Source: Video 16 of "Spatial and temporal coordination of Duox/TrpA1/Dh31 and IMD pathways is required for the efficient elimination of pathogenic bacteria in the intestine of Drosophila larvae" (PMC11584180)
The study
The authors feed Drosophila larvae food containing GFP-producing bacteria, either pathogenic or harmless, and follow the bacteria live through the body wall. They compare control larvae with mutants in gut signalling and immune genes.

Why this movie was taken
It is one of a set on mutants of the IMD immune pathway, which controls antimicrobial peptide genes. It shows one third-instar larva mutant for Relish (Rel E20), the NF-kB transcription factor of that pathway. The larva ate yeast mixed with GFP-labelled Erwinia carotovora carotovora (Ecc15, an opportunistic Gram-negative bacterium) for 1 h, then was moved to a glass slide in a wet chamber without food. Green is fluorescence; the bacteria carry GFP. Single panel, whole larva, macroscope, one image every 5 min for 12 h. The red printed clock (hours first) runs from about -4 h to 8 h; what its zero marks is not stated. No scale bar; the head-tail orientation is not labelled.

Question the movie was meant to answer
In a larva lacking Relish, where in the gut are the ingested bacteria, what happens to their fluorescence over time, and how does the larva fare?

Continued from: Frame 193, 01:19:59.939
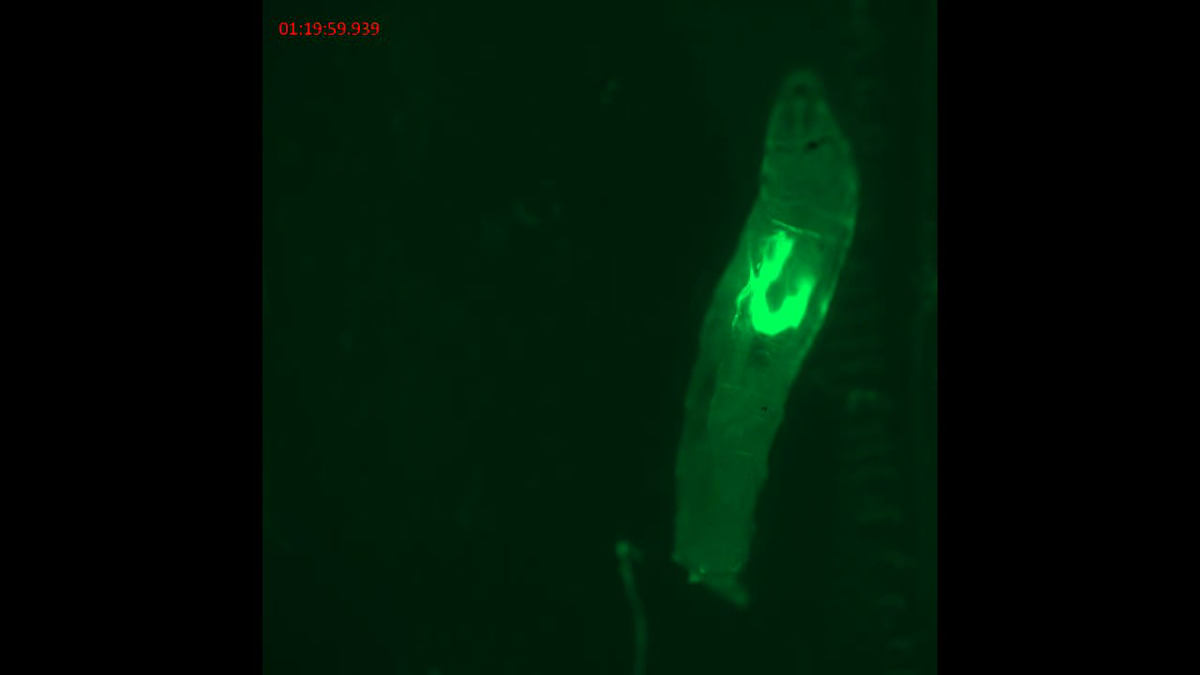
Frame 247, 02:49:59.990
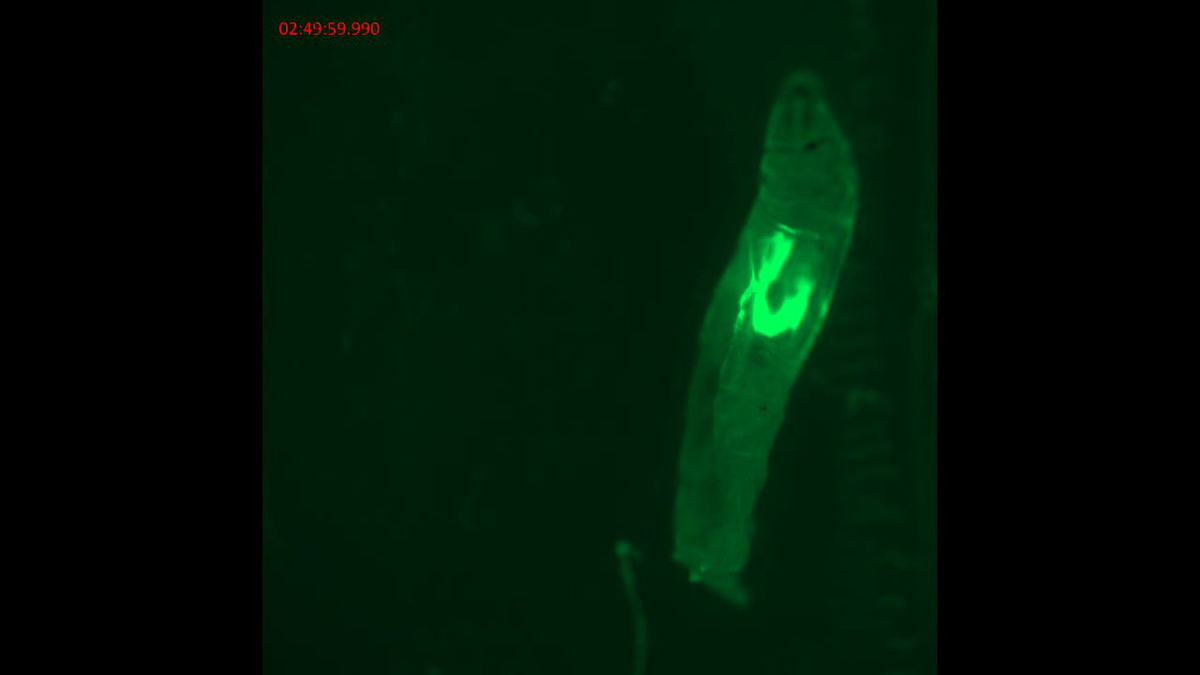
The anterior gut makes one last visible swing and then almost stops, yet it still holds the Ecc15 meal 6 h 50 min into the recording. The bend extends slightly tailward at about 1:40 and returns by 1:45. Small adjustments fade by 2:00, and the loop and stalk then barely change, so the quiet spell has lasted about an hour. Since no GFP-filled stretch appears behind the bend, visible squeezing no longer seems necessary to keep the meal there. Sustained muscle tone, simple lack of propulsion or failing muscle could each explain this. The GFP stays intense, so confinement without Relish has not visibly led to bulk killing, though saturation could hide partial loss or growth.

The body behind the loop changes more. The lengthwise crease gradually sharpens and reaches farther tailward, separating a dim flank from a brighter central strip. The body wall is probably folding as turgor falls, through water loss or failing physiology. The strip has diffuse edges and no dense GFP filling, so it looks more like scattered light than bacterial spread. With no crawling and little gut movement, evidence that the larva is alive is weakening, but death is not established.

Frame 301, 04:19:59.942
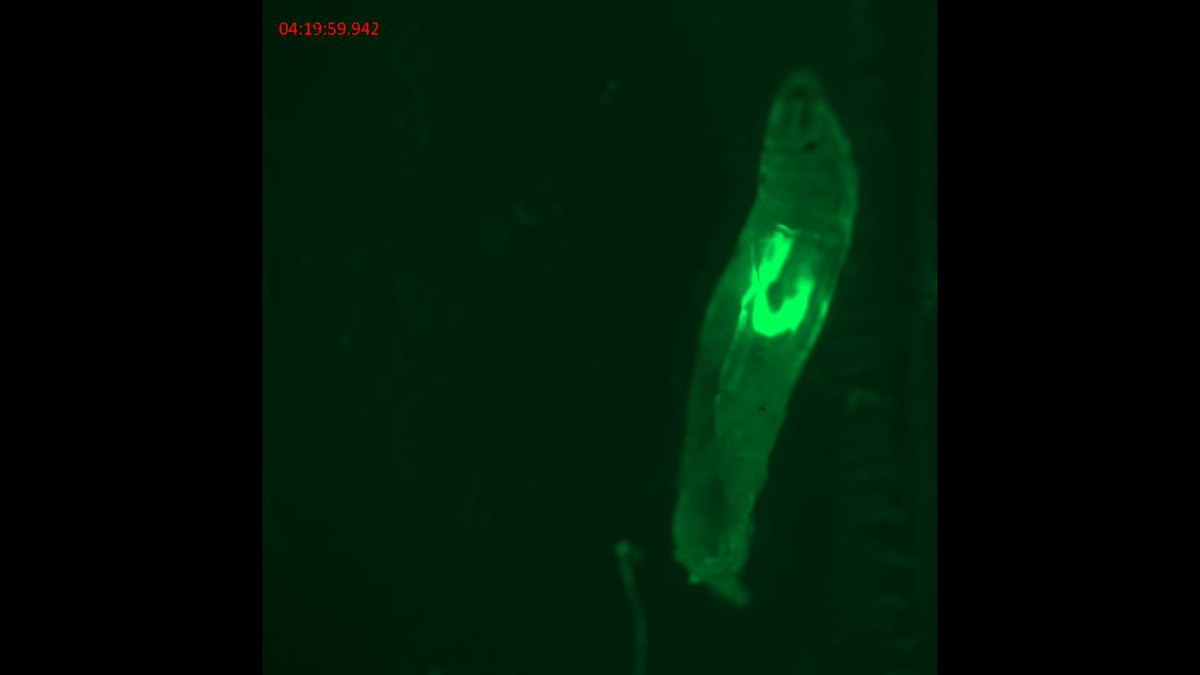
The larva is probably failing or already dead: its body wall keeps collapsing while the gut stays still. The lengthwise crease deepens gradually, and the brighter strip beside it narrows toward the tail into a wedge. From about halfway through the interval, fine wrinkles gather at the rear end and sharpen. Falling turgor, from water loss or the breakdown of muscle and fluid balance, would explain this slow, one-way change better than muscle contraction, which should come and go.

The loop of anterior gut holding Ecc15 barely changes, so its quiet spell is now about two and a half hours, making a brief rest unlikely. No GFP-filled stretch appears behind it 8 h 20 min into the recording. At this stage, absence of propulsion may be enough to keep the meal there. The GFP stays intense, so confinement without Relish has produced no visible bulk clearance, although stable GFP cannot show that every bacterium is alive. No diffuse body-wide rise suggests massive spread into the hemolymph.

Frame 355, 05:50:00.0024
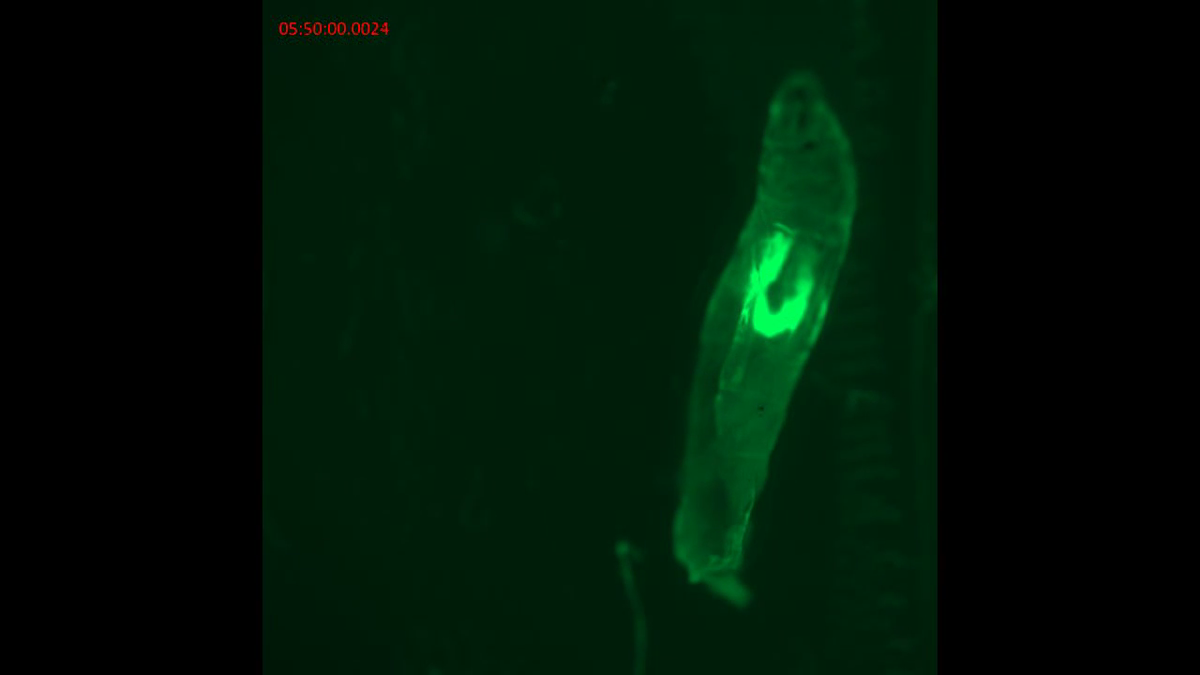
The larva continues to look dead or close to it, as its rear body wall keeps collapsing and no crawling returns. The dark hollow near the tail broadens gradually, the rear wrinkles flatten toward one flank, and that flank sharpens into a thin edge. This slow, one-way sagging fits continued loss of fluid and turgor better than muscle activity.

The anterior gut still holds Ecc15 9 h 50 min into the recording, with no GFP-filled stretch behind the loop. Its bend stays put, while the stalk fills in slightly and the space between the limbs lengthens a little headward. With the gut otherwise quiet for about four hours, passive settling of a slack tube is a likelier cause than renewed peristalsis, though weak residual tone is possible.

The GFP stays intense, although late in the interval the brightest core of the loop shrinks by about a tenth. Slight loss of GFP, or the loop sinking away from the body wall, could cause that; it is not bulk clearance. The projection at the tail, probably the posterior spiracles, starts to brighten in the last half hour. Autofluorescence of drying tissue or bacteria at the rear could explain it. The early block may have been active, but the meal now probably stays because nothing propels it.

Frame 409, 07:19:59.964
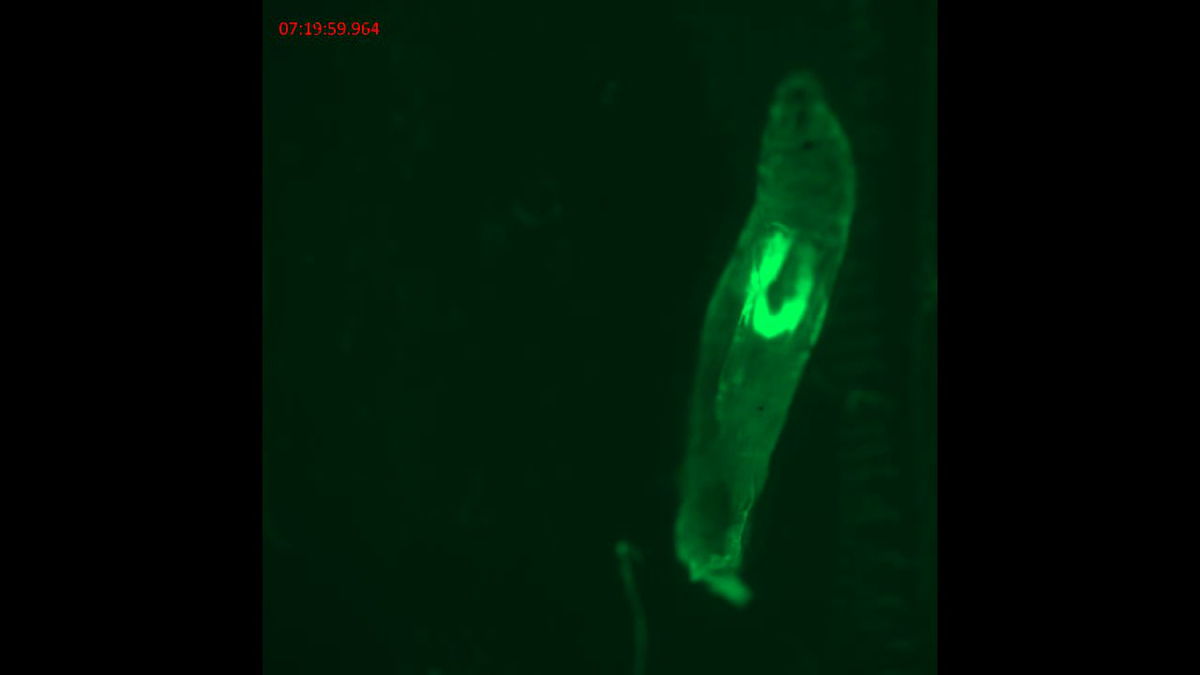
The larva shows no sign of recovery and is most likely dead. It has not crawled, and the anterior gut has now been nearly still for about five and a half hours. The rear body wall keeps its hollow and creased flank, with only a slight further drawing-in near the tail, so the collapse has slowed, probably because most of the turgor that could be lost has already gone.

What changes most is the fluorescence of the rear end. The tail projection grows more than half as bright again and the wrinkled tissue beside it brightens too, while the body between tail and loop does not. Bacteria multiplying at the rear could do this, as could autofluorescence of dying or drying tissue; the GFP signal alone cannot separate them. The rise stays local, so it does not look like bacteria filling the hemolymph.

The gut still holds Ecc15 in the same loop and stalk 11 h 20 min into the recording, with no GFP-filled stretch behind them. The brightest core of the loop shrinks by about a fifth without moving, which could mean modest loss of bacterial GFP or the slack gut sinking deeper. Most of the signal remains. Confinement without Relish has thus not cleared the fluorescence, but saturation and GFP stability leave bacterial survival and growth unmeasured, and the cause of death remains unproven.

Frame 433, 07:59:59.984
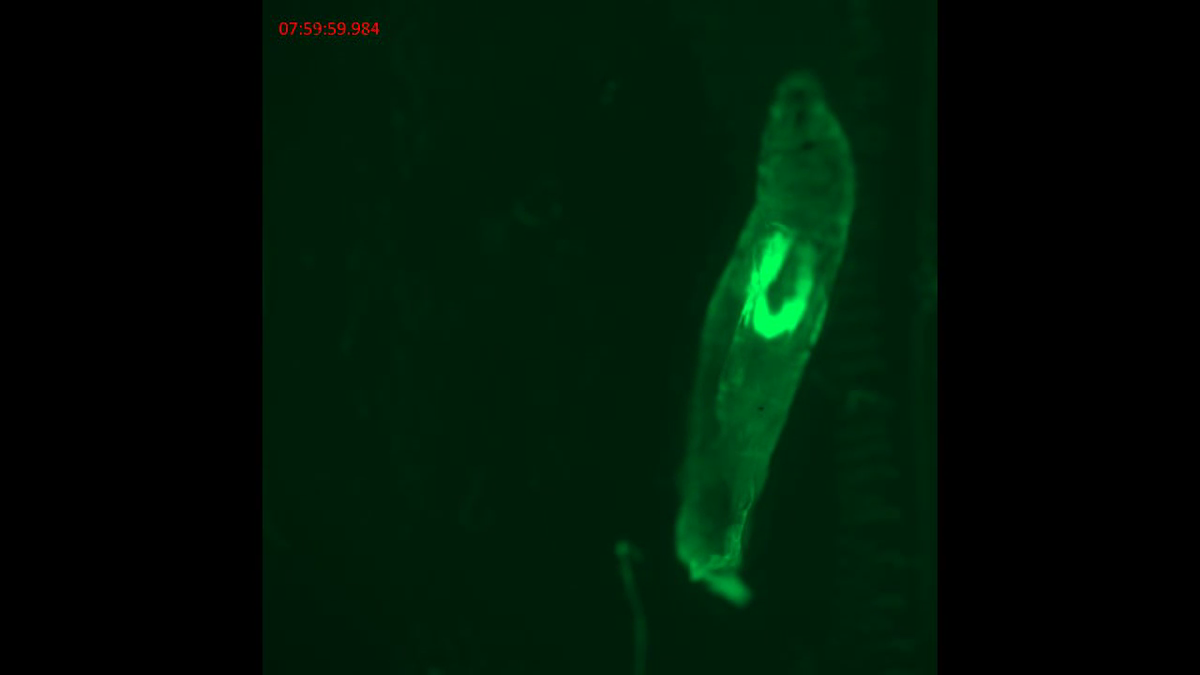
The larva and its gut have stopped moving: over these last 40 minutes the loop, stalk, body folds and tail hollow all hold their shape. Even the slow rear collapse is no longer detectable, as expected once a slack body has lost most of its turgor. Only the rear end still changes, its projection and nearby tissue brightening a little further, so growth of bacteria there or rising autofluorescence continues after movement has ended. With no crawling and a gut almost still for more than six hours, death remains the most likely reading, though its time and cause cannot be fixed.

Twelve hours into the recording, Ecc15 fluorescence still fills the same anterior segment, with none densely filling the gut behind it. In the control larva filmed for the same study, Ecc15 is also held anteriorly, but its bright signal is gone after about two and a half hours while the larva still changes posture. Early confinement therefore did not require Relish, whereas clearance probably did. Missing antimicrobial peptides probably let the trapped bacteria persist and harm the host, yet this compares single larvae: persistent GFP does not prove live bacteria, and starvation or drying could also have contributed to the decline.

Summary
The larval midgut is a muscle-wrapped epithelial tube that can move a meal on, hold it, or attack microbes in it with oxidants, digestion and antimicrobial peptides. This larva lacks Relish, so IMD-driven peptide induction should be largely lost. From the first image (-4 h), Ecc15 fills one loop, probably anterior midgut, and never densely fills the gut behind it. The loop repeatedly changes shape: an open C, nearly a ring at -1:35, then a hook with a headward stalk that alternately stretches and rounds until about 1:10. Visceral muscle probably reshapes the segment, though tilting could contribute. The front body shortens by about 2% of body length, in a step at about -2:20 and then slowly until about -1:20, the last hint of body-wall contraction. The gut makes a last small swing at 1:40 and is nearly still from about 2:00. The body wall hollows behind the loop from about 0:00, is clearly creased by 0:50, and collapses progressively, with a deep lengthwise fold at 4:20 and a hollow rear by 8:00. From about 5:20 the tail end brightens while the loop dims slightly. The larva probably dies, at an unknown time, while the loop remains brightly fluorescent.

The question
Largely answered for location. The ingested Ecc15 stays in the anterior loop throughout (-4:00, -1:35, -0:10, 4:20, 8:00), so confinement does not require Relish. Its fluorescence shows no bulk loss over 12 h. The saturated core of the loop shrinks by about a quarter between 4:20 and 8:00, which could be modest loss or the gut sinking; saturation hides other change, and persistent GFP does not prove live bacteria. The control larva of the same study also holds Ecc15 anteriorly, but its bright signal disappears between about 2 and 2.5 h and it goes on changing posture, so the persistence here probably reflects the missing Relish. The mutant never crawls and its body wall collapses (clearest at 4:20 and 8:00), so it fares badly and is probably dead by the end. Each genotype is one larva here, and unfed or harmless-bacteria mutants would be needed to blame infection for the decline. Active retention is plausible early: the junction between the anterior and acid midgut is described as valve-like, with Dh31 cells that drive its peristalsis (PMC2933646), and in the TrpA1 mutant larva of this study Ecc15 lies in the rear half instead. Later, loss of propulsion alone could hold the meal.

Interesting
1. Confinement outlasts gut movement, and the body wall fails before the gut does. The loop still swings at 1:05 although the crease is already sharp at 0:50; after 2:00 it is still and releases nothing. A sustained sphincter-like contraction or simple lack of propulsion may hold the meal. Timing is well supported, cause is not. Fast imaging of visceral-muscle calcium, with heartbeat to time death, would help.

2. The projection at the tail, probably the posterior spiracles, more than doubles in brightness between 5:00 and 8:00, with the wrinkled rear tissue, while the middle of the body does not. Bacteria growing at the rear would weaken the claim of complete confinement; drying or dying tissue could autofluoresce instead. The change is certain, a bacterial origin is not. In the Relish mutant fed Bt in this study, fluorescence instead comes to fill the body. Imaging larvae fed unlabelled Ecc15 and plating swabs of the tail would test it.

3. Branched streaks beside the loop sharpen and extend tailward until about 1:20, and a finer bright line then follows the crease. Tracheae or folded tissue catching scattered light as the body wall sinks is likeliest, but leakage through a damaged gut wall is possible. Confidence in the change is moderate. Sectioning, a tracheal marker and bacterial counts from hemolymph would separate these.

